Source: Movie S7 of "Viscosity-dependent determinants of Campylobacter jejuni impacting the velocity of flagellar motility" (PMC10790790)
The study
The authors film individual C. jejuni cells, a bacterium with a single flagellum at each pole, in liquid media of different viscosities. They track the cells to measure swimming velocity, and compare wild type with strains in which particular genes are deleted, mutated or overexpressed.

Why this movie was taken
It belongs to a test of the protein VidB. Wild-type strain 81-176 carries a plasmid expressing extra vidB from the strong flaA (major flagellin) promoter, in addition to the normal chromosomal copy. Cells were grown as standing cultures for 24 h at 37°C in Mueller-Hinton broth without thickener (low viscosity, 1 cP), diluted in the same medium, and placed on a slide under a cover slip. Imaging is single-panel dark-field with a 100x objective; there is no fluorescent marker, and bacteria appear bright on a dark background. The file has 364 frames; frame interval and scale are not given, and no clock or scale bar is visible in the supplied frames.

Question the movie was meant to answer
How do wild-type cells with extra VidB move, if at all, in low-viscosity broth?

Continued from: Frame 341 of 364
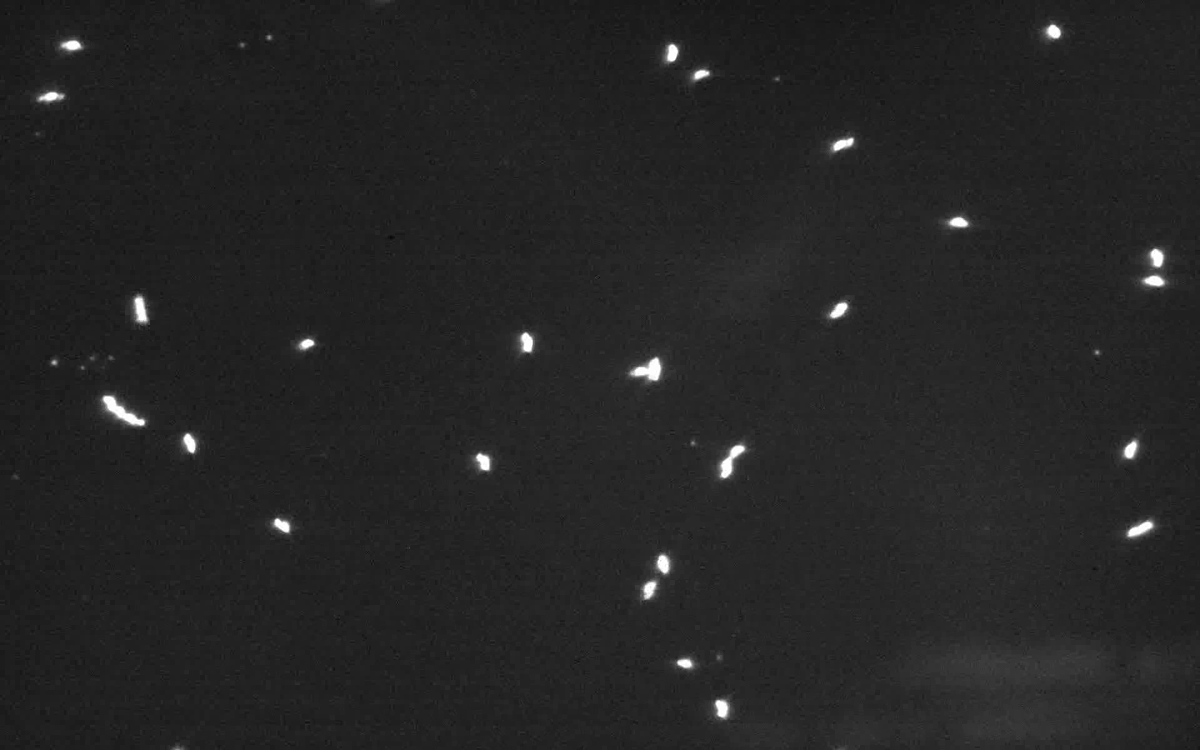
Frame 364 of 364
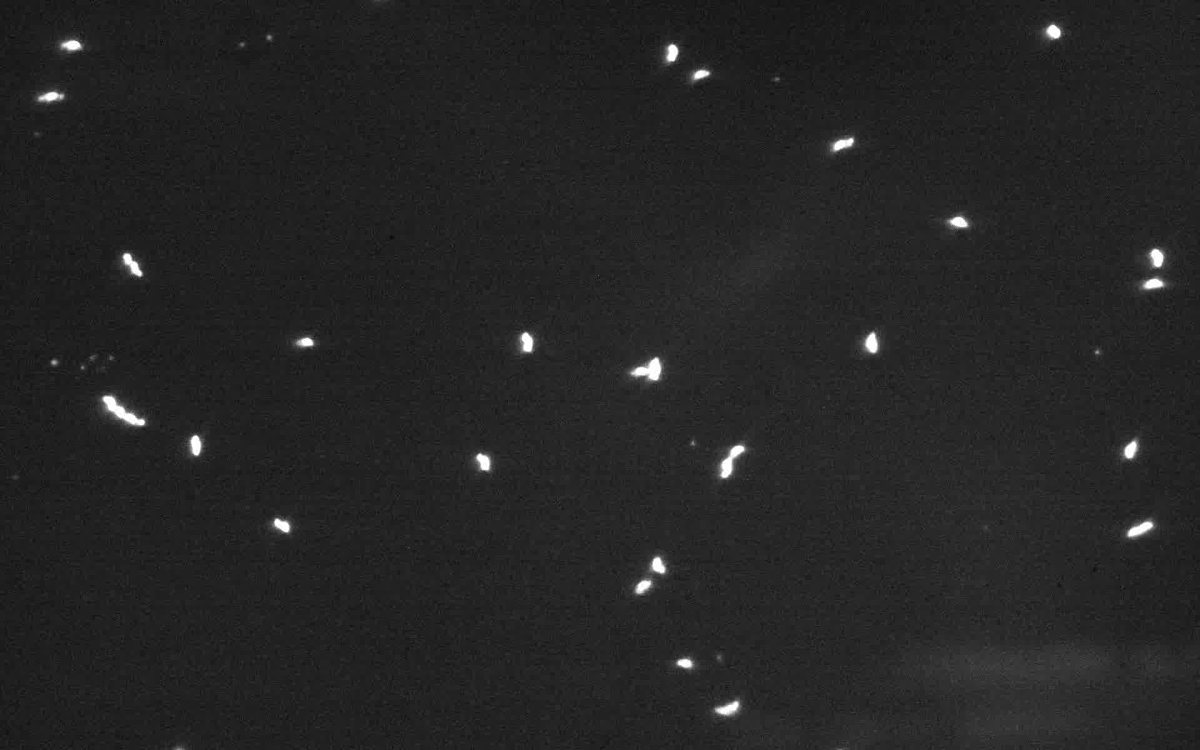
The long rod switches its motors twice more at the end of the movie, so cells with extra VidB keep running and reversing to the last frame. It advances nearly one body length, backs a little farther with its former rear pole leading, then swims forward again for close to two lengths. Its axis swings roughly 70° while backing, then farther the other way, but never turns end over end, so these are true reversals, with probable steering by the glass.

The cell right of centre advances about one body length, stalls, then abruptly pivots nearly 90° and moves off, again like a working motor on a lightly held body. The pair below the centre folds and stops for about ten frames, opens briefly, then folds again with little net travel, so it halts whenever its joint is bent. The lower-edge cell also swings late. Most others stay fixed.

Overall, excess VidB does not abolish swimming, steering or reversal in these few cells in thin broth, but most cells never swim. Within this movie alone, with no control or time scale, VidB's effect on speed or motile fraction cannot be told.

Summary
*Campylobacter jejuni* swims with a helical body and a rotary flagellum at each pole. In other work, wrapping the leading filament around the body lets both flagella push together, though in thin broth only about half the cells swim wrapped (PMC7332011). VidB is described as a brake or clutch that lowers motor output at low viscosity, opposed by VidA (PMC12445086). Filaments are not visible here.

Directed swimming is visible by frame 10 in a few of roughly two dozen cells or groups, while about three quarters hold position throughout, as steady as objects fixed to the glass. A long rod runs, stalls and reverses about a dozen times (near frames 27, 35, 60 and 75, then repeatedly from about 200 to the end), with one long reversal-free stretch between. It meets a fixed spiral chain by frame 168 and backs free by frame 231. A lower cell reverses once near frame 24, then swims more than sixty body lengths without reversing, mostly curving right, before fading by frame 277 and rocking in place by frame 341. A close pair crosses most of the field with repeated folded halts. The upper-right cell of the early frames, the same one later described as right of centre, creeps, pivots and runs intermittently. Unrelated directions beside still particles argue against flow.

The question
Some cells with extra VidB swim actively in low-viscosity broth: they make sustained runs, steer, pause and reverse. That part is answered clearly. Most cells, however, never swim.

Without a frame interval or scale this movie gives no velocity, but companion movies of the study help. By the same tracking, about 80% of detected cells here were fixed over five-frame windows, against 13% in the wild-type movie at 1 cP, 90% in the *vidA* mutant and 4% in the *vidA vidB* mutant. Extra VidB therefore resembles loss of VidA, and the stillness of the *vidA* strain disappears when VidB is also absent. This fits a low motile fraction caused by unopposed VidB. Per frame, the few swimmers here are not clearly slower than wild-type swimmers, so the difference lies mainly in how many cells move. The evidence is one movie per strain with different cell densities and no vector-only control. Still cells may be attached with working motors, or may have settled and stuck because their motors were braked. VidB excess itself is not visible.

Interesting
1. The pair travels only when open, with a spacing that varies by about 2%, and nearly stops whenever it folds to about three quarters of that spacing or less (about eleven times, from frame 15 to the end). In several folds the leader backs while the trailing member pivots crosswise. These may be sisters on a flexible division joint, folding when their thrusts oppose. Confidence is moderate; entangled flagella could do the same. Membrane and flagellar labels at higher magnification would test this.

2. Switching differs between cells: the long rod reverses about a dozen times, whereas the lower cell shows one reversal and then none until it stalls. Body length, signalling or VidB dose could cause this. The difference is clear, but its cause is a guess from two cells. Tracking many cells with a VidB reporter, plus a *cheY* mutant, which swims without switching (PMC7332011), would help.

3. Some apparently fixed cells jump or pivot and stop (lower-edge cell, from frame 41 on), and the cell right of centre turns steadily in one sense through most of a circle (frames 228–247), as a tethered cell with a working motor would. The still fraction may therefore include attached cells with working motors. Confidence is moderate. Compare non-stick glass, imaging away from surfaces and a paralysed-motor mutant.

